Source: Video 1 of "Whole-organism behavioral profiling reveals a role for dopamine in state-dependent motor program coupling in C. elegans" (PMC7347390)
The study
The authors built tracking microscopes that follow single freely moving adult C. elegans for hours and measure locomotion, posture, feeding, defecation and egg-laying. They sorted body posture over time with a hidden Markov model (posture-HMM), an unsupervised method that assigns each moment to one of nine states.

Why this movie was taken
It shows example clips of the nine states. Brightfield (infrared) images, no fluorescent marker; the worm is dark on a pale background. The layout is a 3 x 3 grid, each panel with a printed label: Roaming and Dwell 1 to Dwell 8 (the authors' state names), the Dwell labels with a short description. The Dwell 2 label (top right) is present in the first frame but missing in the last. Animals are probably well-fed wild-type adults, about 72 h old, on an E. coli OP50 lawn; the caption does not give genotype. Recording was at about 20 frames per second, with saved images cropped around the worm, so panel position does not show distance travelled. Clips differ in length and are looped, so a jump may be a restart. No clock or scale bar; playback speed not stated.

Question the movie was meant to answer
What posture and movement does the worm show in each panel, and how do the panels compare?

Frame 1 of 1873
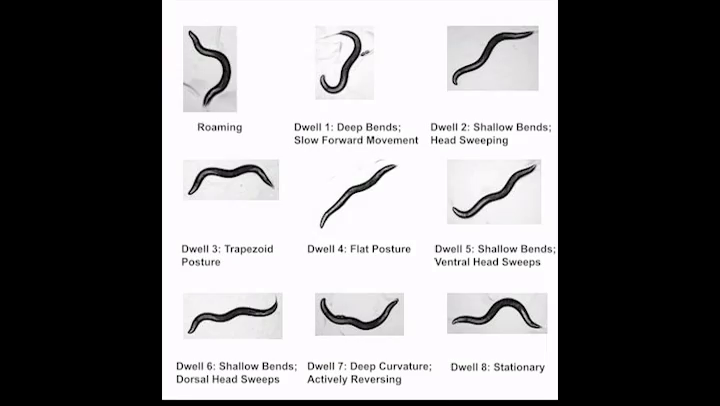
Each worm holds its shape through dorsal-ventral muscle contraction, and these nine adults hold clearly different shapes. A crawling worm lies on its side, with 95 body-wall muscle cells in four strips working against an internally pressurised cuticle. From other work, excitatory cholinergic motor neurons contract one side while GABAergic neurons relax the other. B-type motor neurons drive forward waves and A-type reverse waves, and separate head motor neurons let the head sweep semi-independently. On food, worms alternate between roaming and dwelling for minutes at a time; serotonin favours dwelling and PDF neuropeptide roaming. The experiment asks whether dwelling, usually treated as one slow state, contains distinct postural states.

The roaming worm carries a strong mid-body bend with opposing bends toward its ends, as expected of a crawling wave. Dwell 1 is bent more deeply, its blunt, paler head end hooked back. Dwell 2, 5 and 6 have shallower trunks, with curvature concentrated near the ends, and Dwell 4 is nearly straight. Dwell 3 has a flat-topped arch, Dwell 7 a broad C-like curve, and Dwell 8 a pronounced mid-body arch, so being stationary need not mean being straight. One frame shows posture only; crawling, reversing, sweeping and stillness still need to be tested over time.

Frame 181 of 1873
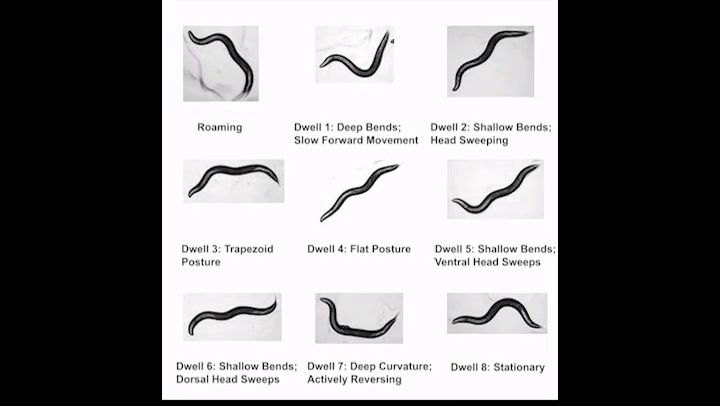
Locomotion now separates into fast whole-body waves, slow forward creeping and head movements over a nearly fixed trunk. In the roaming worm the mid-body bend shifts tailward while a new opposite bend forms behind the head, as B-type motor neurons would produce during forward crawling; against marks on the lawn it advances about 30% of a body length. Dwell 1 does the same with deeper bends: its head unhooks, the deep bend moves along the trunk, and the tail draws level with an object that had lain beside the body. It covers about as much ground here, although playback rates may differ between clips.

Dwell 2 and 3 also creep forward, by about 5%, while their trunk bends drift tailward and Dwell 3 loses its mid-body dip. So their head movements ride on a slow body wave. Dwell 5 and 6 mainly move the head, with Dwell 6 bending and straightening it repeatedly while the trunk hardly changes; head motor circuits are probably active while trunk waves are weak. Dwell 4 stays shallow.

Dwell 7 unhooks its head and creeps forward about 13%, with two oval lumps sliding tailward along its inner side. This is the opposite of its label. Dwell 8 keeps its arch unchanged; muscle tone or grip from the surface film could hold it.

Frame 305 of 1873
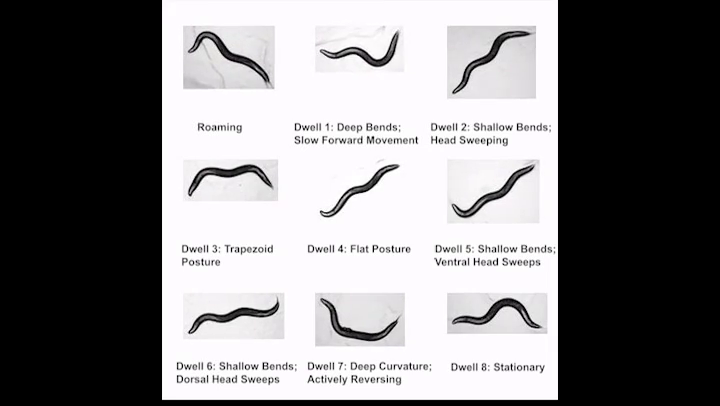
The roaming and Dwell 1 worms continue the strong forward waves, while the others move mainly their heads over slow or fixed trunks. In the roaming worm the old bend runs out through the tail, which straightens as the head swings over and starts a new bend behind it; it gains about 35% of a body length. The Dwell 1 worm sends its deep bend more slowly toward the tail and leaves the nearby object behind, now gaining about 10%. Dwell 2 creeps 2-3%, and Dwell 3 about 5% before its clip restarts.

Dwell 4 curls its head while its trunk stays shallow, so a flat posture does not mean an inactive head. Dwell 5 straightens its head, tips the end slightly to the opposite side, then re-curls to its usual side, as a biased rather than strictly one-sided sweep would; that the usual side is ventral rests on the label. Head muscles, with their own motor neurons, are probably cycling without recruiting the trunk.

Dwell 3 abruptly regains its early mid-body dip, a loop restart. Dwell 7's outward head bend relaxes over a nearly fixed trunk, with no clear reverse wave yet. Dwell 8 stays still.

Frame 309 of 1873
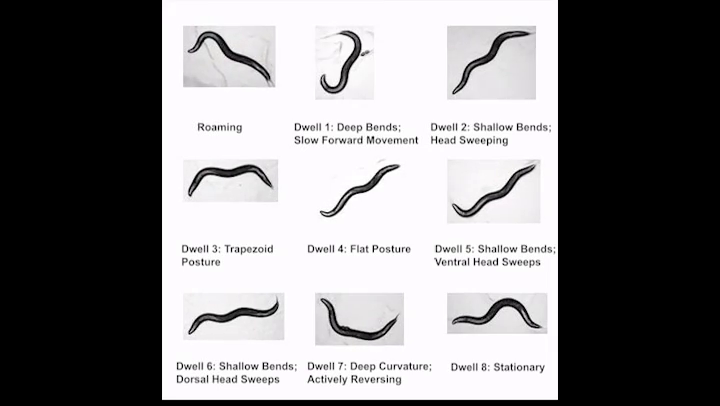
Most worms barely move in these four frames, and the one large change is not a movement. The Dwell 1 worm seems to go from a body trailing one deep rear bend back to a hooked head with the small object beside its trunk, but this is almost certainly its clip restarting. The pose and the object's place match the opening frame. To get there the worm would have had to back up past the object and rebuild every bend while the other eight changed little, too fast for body-wall muscle in a slow crawler. It is not a reversal.

The restart does put the clip's two ends side by side. The deep bend opens the same way at both, at the head first and behind mid-body last, so it is probably one bend passed down the body as the worm threads forward through it. That fits B-type motor neurons sending a slow, large-amplitude wave tailward, and supports the earlier reading of forward movement.

The roaming worm continues its wave, gaining 1-2% of a body length. Dwell 7 slips back by about 1%, which may be the start of a reversal but is too small to tell.

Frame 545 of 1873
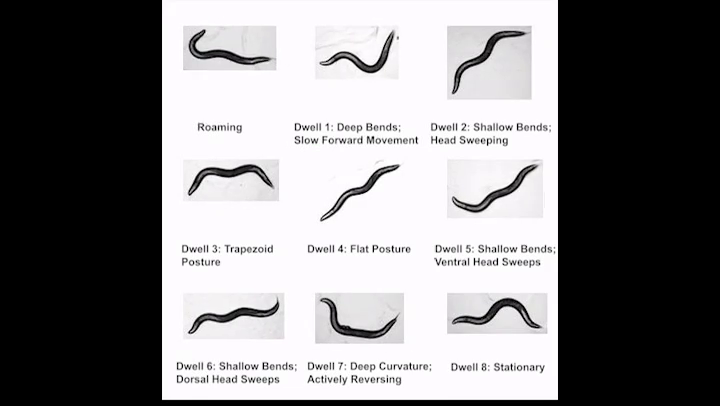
Dwell 7 really reverses early in this interval. Over about 24 frames its whole bend pattern shifts toward the head, its tail slides back toward marks on the lawn, and the lumps on its inner side move closer to the head, a retreat of roughly 5% of a body length. The clip then restarts, abruptly re-hooking the head, and the worm unhooks and creeps forward about 14%. A-type motor neurons, which drive backward locomotion in other work (PMC5780044), are the likely source of the backing, though posture does not report their activity.

The roaming worm passes the bend behind its head toward the tail as an opposite bend follows it. The trunk then flattens while the head curls into a deep bend, perhaps the start of a steering turn. Dwell 1 repeats its earlier sequence, so it adds no independent test, but its head flexes and relaxes while the deep trunk bend moves tailward. Head motor neurons are therefore probably cycling on top of the slower B-type-driven wave.

Dwell 2, after a restart, creeps forward about 7% as its trunk bends drift tailward. Dwell 3 flattens, creeps forward and curls its head, then restarts with its dip. Dwell 4, 5 and 6 mainly flex the head; Dwell 4's clip also restarts and its shallow bends slip slightly headward. Dwell 8 holds its arch.

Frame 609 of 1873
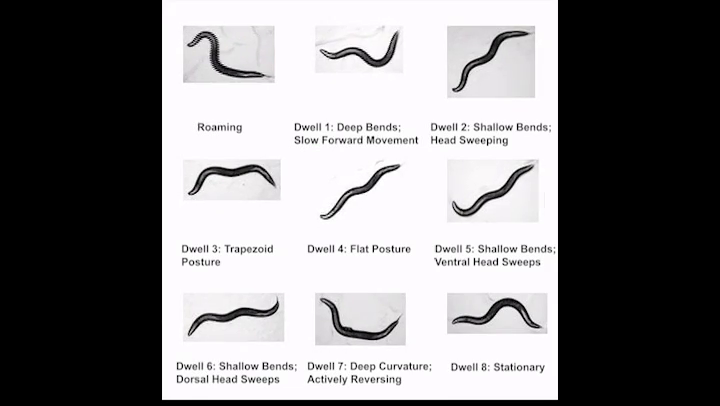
The roaming worm is turning its deep head bend into a travelling body wave. That bend moves steadily back into the anterior trunk while the head swings the opposite way and forms a counter-bend, and the rear trunk stays nearly straight. This continuity makes the earlier suggestion of a clip restart unlikely. A steering turn remains possible, but a large forward wave is enough to explain the sequence. B-type motor neurons probably relay the bend: in other work, they sense curvature in the segment ahead and activate the muscle behind. The comb-like outline is video interlacing, consistent with rapid motion.

Dwell 1 keeps its deep rear bend, which changes slowly, while its head straightens and then flexes the other way, so the head cycles faster than the trunk wave.

Dwell 2, 3 and 4 hook their heads late in the interval, Dwell 5 curls further to its usual side, and Dwell 6 straightens, all over stable trunks. Dwell 7 mainly straightens its head, still without a clear reverse wave, and Dwell 8 is unchanged.

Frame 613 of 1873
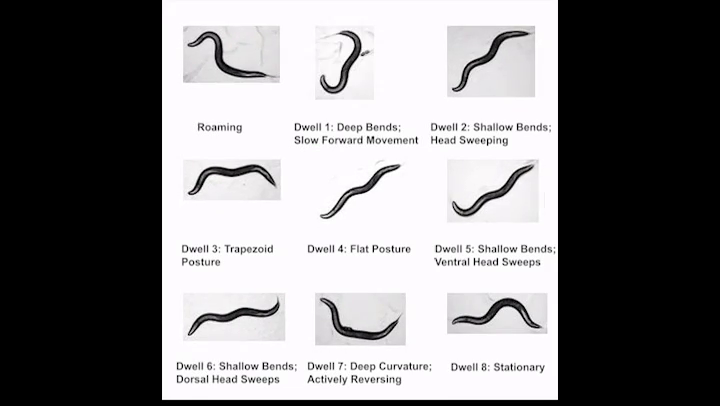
No Dwell 1 reversal or sudden coil happened here: its clip has almost certainly restarted again. The worm goes from a deep rear bend to a hooked head, with the small object back beside its trunk, while the other animals barely change; body-wall muscle could not rebuild every bend and back the worm past that object so quickly. The two restarts are about 304 frames apart, so Dwell 1's notes since frame 309 describe the same behaviour seen twice. Its slow forward wave, with the head flexing on top, therefore rests on one short sequence from one animal.

The roaming worm continues its forward wave: the anterior bend has slipped slightly back from the head, leaving a longer stretch of neck ahead of it, as B-type motor neurons would probably produce. It gains only about 1.5% of a body length because the interval is short; this is still close to its fastest pace. The other seven worms hold their postures, too briefly to show whether their head sweeps have paused.

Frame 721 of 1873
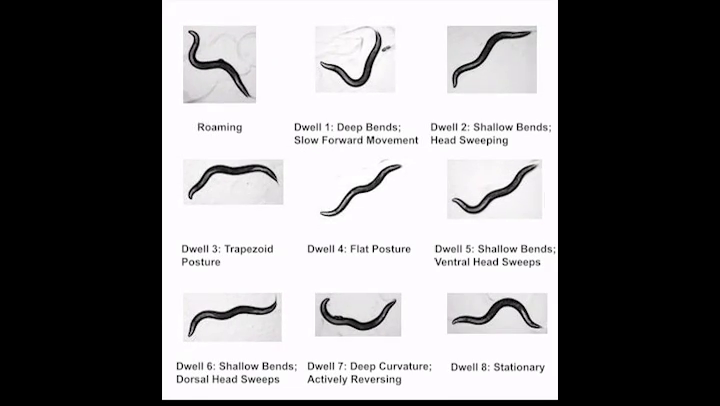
The roaming worm probably lays an egg while crawling. Its outline is smooth until about frame 693; by frame 697 a rounded bump stands out at mid-body, where the vulva lies, on the outside of the bend. Nothing had approached that spot along the body from the head, so the bump most likely came out of the worm, although the vulva itself is not resolved. The forward wave goes on behind the head, but the pace drops from about 35% to 21% of a body length per 100 frames. In other work VC motor neurons slow locomotion around egg release (PMC5142809), a possible cause here.

Dwell 7 makes a true short reversal late in its clip: from about frame 641 its bends shift headward together, the tail backs toward lawn marks, and the lumps beside it move nearer the head, about 6% of a body length. A-type motor neurons probably drive this. The sudden hooked head and raised tail that follow are a clip restart.

Dwell 1 unhooks its head and slides past the object again, a looped sequence. Dwell 2, 5 and 6 flex and relax their heads, with restarts in 2 and 6 not far from this period's middle or end. Dwell 4 curls its head deeply and partly relaxes it. Dwell 3 creeps forward about 4% as it flattens, and Dwell 8 stays still.

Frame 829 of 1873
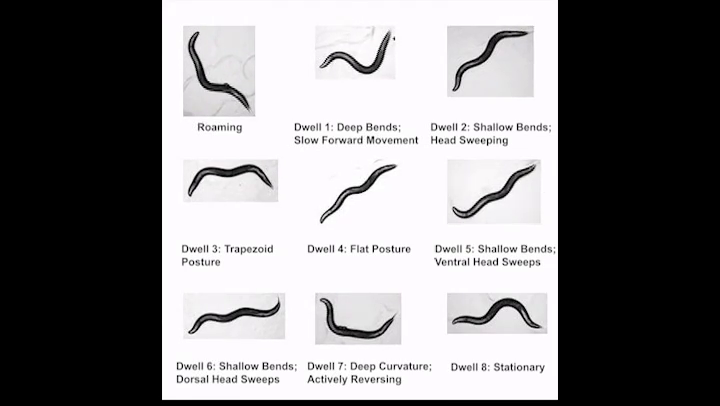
The roaming worm crawls on at a much reduced pace, and the bump slides backward along it. The bump lies about 59% of the way from head to tail at the start and 72% at the end, matching an advance of about 15% of a body length over the lawn. An object left on the lawn would do this, whereas vulval tissue would keep its place on the body, so an egg resting beside the worm is the best reading. Forward speed falls to about 10% of a body length per 100 frames. In other work locomotion slows for about a second around egg release (PMC5142809), but this slow spell lasts longer than the release and the worm was equally slow early in its clip, so egg-laying may not be the only cause. The head straightens, then tips the other way, starting the next half-cycle.

Dwell 7 creeps forward about 11%: its head unhooks and tips outward, its bends settle tailward and the lumps slip back along it, a forward phase that B-type neurons would suit.

Dwell 5 relaxes its head past straight, then re-curls to its usual side; Dwell 2 hooks and releases while creeping forward about 3%. Dwell 3 and 4 change abruptly, as their clips restart. Dwell 1 repeats its loop, and Dwell 8 stays still.

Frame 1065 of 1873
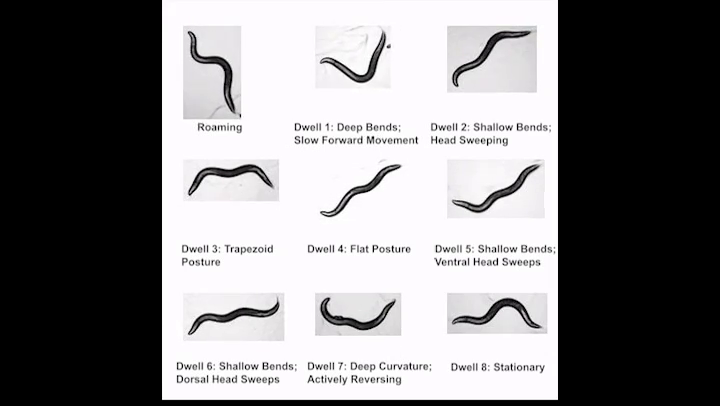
The roaming worm crawls clear of its probable egg and speeds up again. The bump slides along the rear body, reaches the tail tip, and ends as a dark speck on the lawn behind it, so it was never part of the body. The worm stays slow, near 10% of a body length per 100 frames, until about frame 920, then returns to about 35%. Meanwhile the old mid-body bend runs out through the tail, and a new opposite bend grows behind the head and travels to mid-body, a full forward wave probably relayed by B-type motor neurons.

Dwell 7 reverses again late in its clip, from about frame 973: its bends shift headward, the tail retreats toward lawn marks and the lumps move closer to the head, about 6% of a body length in some 32 frames. The hooked head with raised tail that follows at once is a clip restart. This is the same looped reversal, so it adds no independent event.

Dwell 1 restarts and repeats its loop. Dwell 4 slowly curls its head, and Dwell 2 does so before restarting; Dwell 5 relaxes its curl, and Dwell 6 curls and releases. Dwell 3 flattens and creeps forward about 9% with its head hooking, then restarts. Dwell 8 stays still.

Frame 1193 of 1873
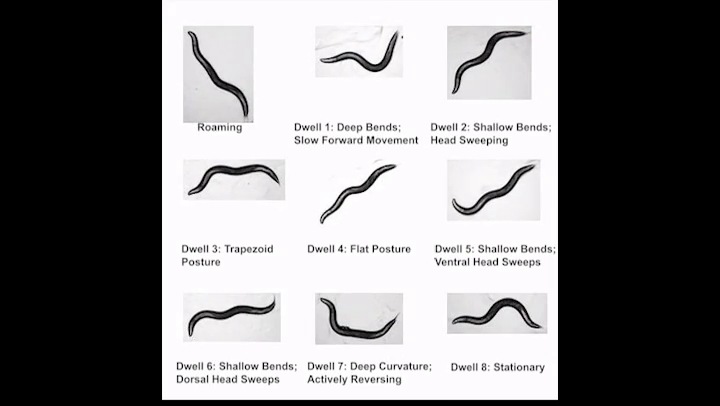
The roaming worm keeps crawling forward, about 22% of a body length, but with a shallower wave. The bend behind its head moves back to mid-body while the former mid-body bend shifts into the rear half, in the order expected of B-type motor neurons. The trunk then flattens while the head tips back and forth. Sensory feedback or weaker neural drive could reduce amplitude; posture cannot tell which.

Dwell 1's loop again shows its head flexing and straightening as the deep bend moves tailward. Dwell 2 releases its hook and creeps forward about 5% as its trunk bends drift tailward. Dwell 3 turns its head outward and creeps about 4% while keeping its flat-topped arch. Dwell 5 re-curls to its usual side, and Dwell 6 bends its head toward one side, over mostly stable trunks. Dwell 4 curls, then abruptly straightens, a clip restart.

Dwell 7 unhooks and tips its head outward, the earlier clip repeated. It creeps forward about 11%: its curvature settles tailward and the lumps slide back along its inner side. This is the forward phase that came before its short reversals. Dwell 8 holds still.

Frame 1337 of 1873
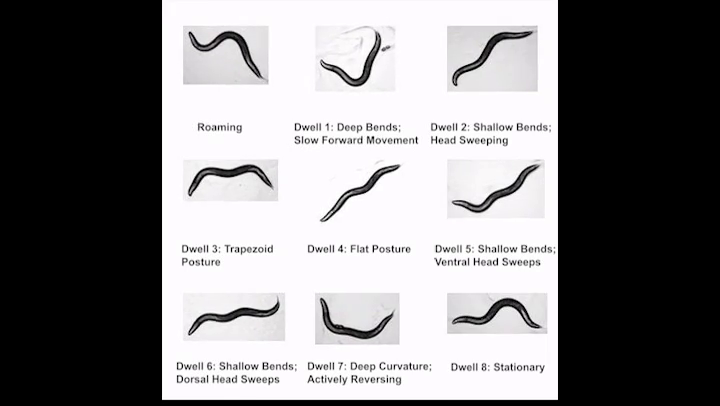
The roaming worm regains a deep forward wave, so the shallow phase was brief. Its head tips to one side and curls over a nearly straight trunk; the bend deepens, moves to mid-body and is followed by an opposite head bend, carrying the worm about 38% of a body length. This order fits head motor neurons starting the wave and B-type neurons relaying it. A similar sequence appeared around frames 545-609, but the footage runs on here without a break, so this is a new cycle.

Dwell 7 is quiet until late, then reverses. From about frame 1305 its bends shift headward together, its rear trunk curves more, its tail backs toward lawn marks and the lumps end nearer the head, a retreat of about 6% of a body length that A-type neurons would suit. It repeats the earlier looped backing.

Dwell 5 and 6 each bend and relax their heads more than once, mostly to their usual sides, and Dwell 5 finishes by tipping slightly the other way. Dwell 2 hooks its head after its clip restarts. Dwell 4 swings its head to one side and straightens it. Dwell 3 creeps forward as it hooks its head, then regains its dip at a restart; Dwell 1 has also restarted. Dwell 8 stays still.

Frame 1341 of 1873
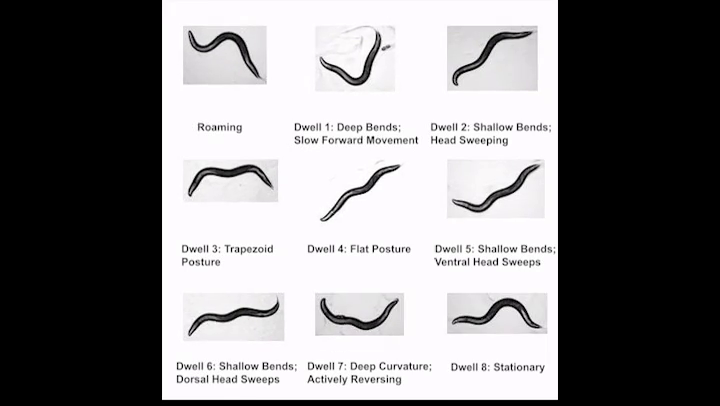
No real reversal or head sweep happened in Dwell 7 during these four frames; its clip has almost certainly restarted. Its head hooks, its rear trunk reshapes and marks on the lawn around it change all at once, while the other eight worms barely move. The new pose also matches the hooked head with raised tail seen around frames 721 and 1065. This jump is separate from the short backing just before it, in which the bends shifted headward gradually.

The jump sets the clip's end beside its start. The lumps lie about 31% of the way from head to tail at the start and about 38% at the end. Since they move with marks on the lawn, Dwell 7 made a net advance of about 8% of a body length: a forward creep of about 14%, then a retreat of about 6%. So the animal switches direction within one clip, probably from B-type to A-type drive, and its backing undoes less than half of its advance. The roaming worm's head and trunk shift only slightly, consistent with its continuing forward wave.

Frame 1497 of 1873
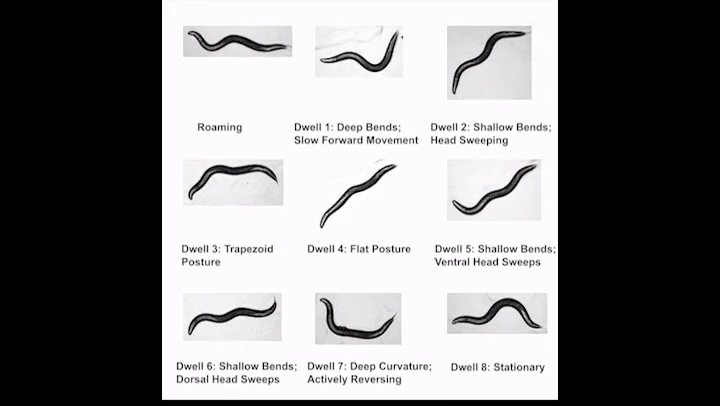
The roaming worm sends almost one full forward wave down its body, but with shallower bends late on, and gains about 37% of a body length. Its head swings over, and the new bend behind it moves back while the old mid-body bend runs into the tail. The head then swings back, and a bend like the starting one returns behind it, over a flatter trunk. The order still fits B-type relay, so the wave can shrink without breaking up, perhaps through weaker motor drive.

Dwell 1 repeats its loop. Dwell 2 releases, hooks and releases its head again while creeping forward about 6%, and Dwell 3 turns its head out, then in, while creeping about 5%; in both, trunk bends drift tailward. Dwell 5 and 6 curl and partly relax their heads over stable trunks. Dwell 4 keeps its head curled, then is suddenly straight, a clip restart.

Dwell 7 unhooks its head and tips it outward while creeping forward about 12%. Its curvature settles tailward and the lumps slide back along it, so this is the forward phase of its clip again, with no reversal yet. Dwell 8 stays still.

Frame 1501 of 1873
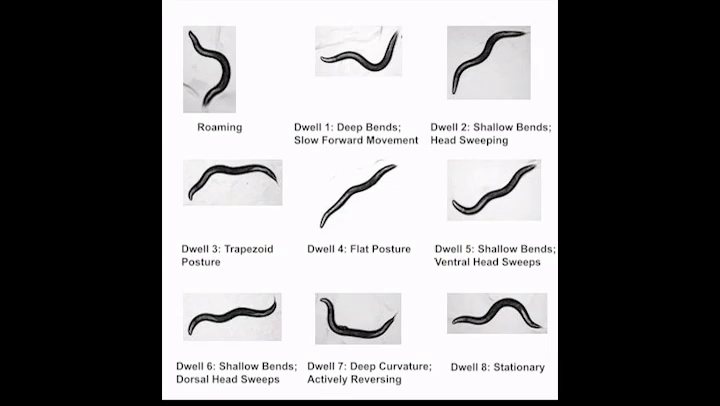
The roaming worm did not make a sudden turn here; its clip has almost certainly restarted. In four frames its trunk swings from lying across the panel to running lengthwise, its shallow wave becomes a deep mid-body bend with counter-bends at both ends, and new marks appear on the lawn around it, while the other eight worms hold almost the same poses. Body-wall muscle could not reshape and reorient the whole animal that fast, and the new posture matches its opening one.

The roaming worm was therefore filmed for about 1,500 continuous frames, in which it crawled roughly 3.6 body lengths forward. The deep and shallow phases are separate cycles in one animal, meaning that roaming tolerates variable wave amplitude and pace while bends keep passing tailward. B-type relay could preserve that order as motor drive or sensory feedback varies, though posture cannot identify the cause.

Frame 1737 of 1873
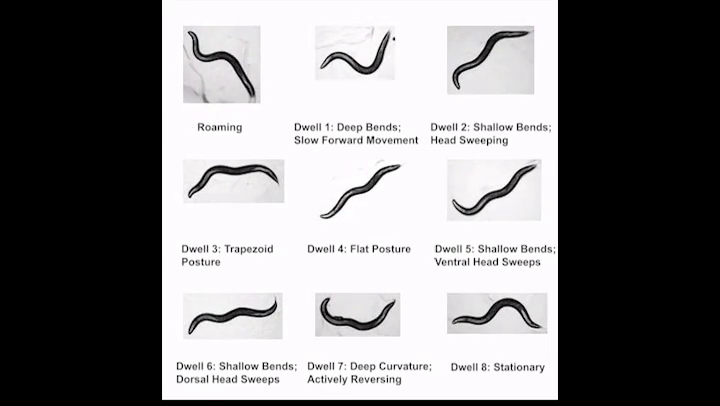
The roaming worm is crawling forward in its opening wave replayed. Its deep mid-body bend slides back and runs out through the tail, which straightens, while the head swings over, curls and leaves a new opposite bend behind it. This is the order B-type relay should give, but it matches the sequence up to frame 305, so it adds no independent wave.

Dwell 7 holds its head outward, then from about frame 1641 backs up for some 32 frames: its bends shift headward, the tail retreats toward lawn marks and the lumps move nearer the head, about 6% of a body length. The sudden hooked head and raised tail that follow, about 340 frames after its last restart, are another loop. The backing has recurred at the same point of each repeat, so it is one real reversal replayed, probably A-type driven.

Dwell 1 restarts early, then threads forward past its object while its head flexes and straightens. Dwell 2 hooks its head after a restart and creeps forward about 4%. Dwell 3 restarts with its dip, then flattens as it creeps about 5%. Dwell 5 straightens then re-curls to its usual side over a stable trunk, as head circuits acting without trunk recruitment would do. Dwell 8 stays still.

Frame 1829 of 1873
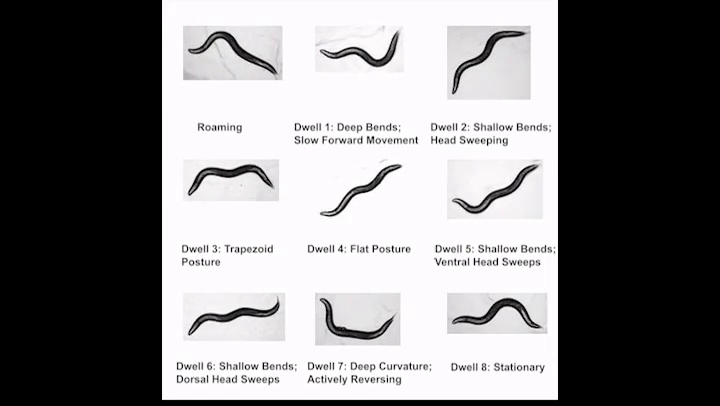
The roaming worm starts its next half-wave: its head swings over and curls to the opposite side, and this bend passes into the anterior trunk while the old mid-body bend moves rearward and fades, leaving the rear nearly straight. Head motor neurons probably start the bend and B-type neurons relay it. Counting from the restart near frame 1500, this replays roughly frames 240-330, so it is not an independent cycle.

Dwell 1, also looped, flexes, straightens and flexes its head again within the time its deep rear bend shifts only slightly tailward, so the two rhythms differ in pace within one animal.

Dwell 2 releases its head hook while creeping forward about 3%, and Dwell 5 curls a little further to its usual side and then straightens, over a steady trunk. Dwell 3 creeps forward about 4% and hooks its head, then abruptly regains its dip at a restart.

Dwell 7 unhooks its head and creeps forward about 10%, its anterior bend moving back along the body together with the lumps. This is the forward phase of its loop, the part that precedes its brief backing. Dwell 8 holds its arch.

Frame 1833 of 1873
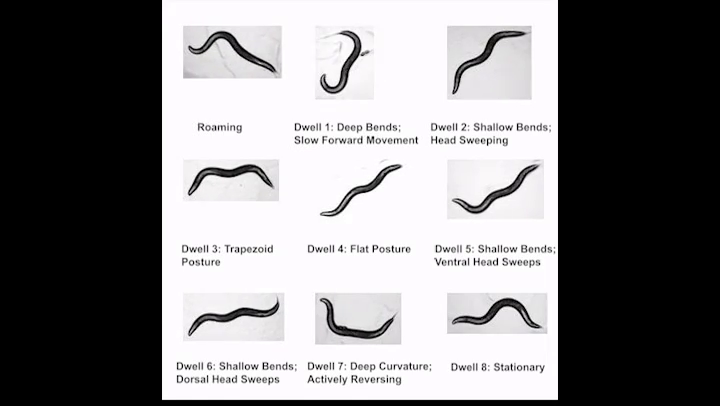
The Dwell 1 worm neither reversed nor coiled here; its clip has almost certainly restarted. Within about two frames its deep rear bend is replaced by a hooked head over a differently oriented trunk, with the small object back beside it, while the other eight worms barely change. Body-wall muscle could not rebuild every bend and carry the animal back past that object so fast. The timing fits too: this falls four periods of about 304 frames after the restart near frame 613. Dwell 1's slow forward wave, and the faster head flexing on top of it, therefore still come from one short sequence in one animal, replayed about six times.

The roaming worm tips its head slightly further, extending the counter-bend ahead of its anterior bend. Head motor neurons are probably beginning the next half-wave, which B-type neurons would then relay, though this too is replayed footage. The other worms hold their postures, too briefly to show whether their head sweeps have paused.

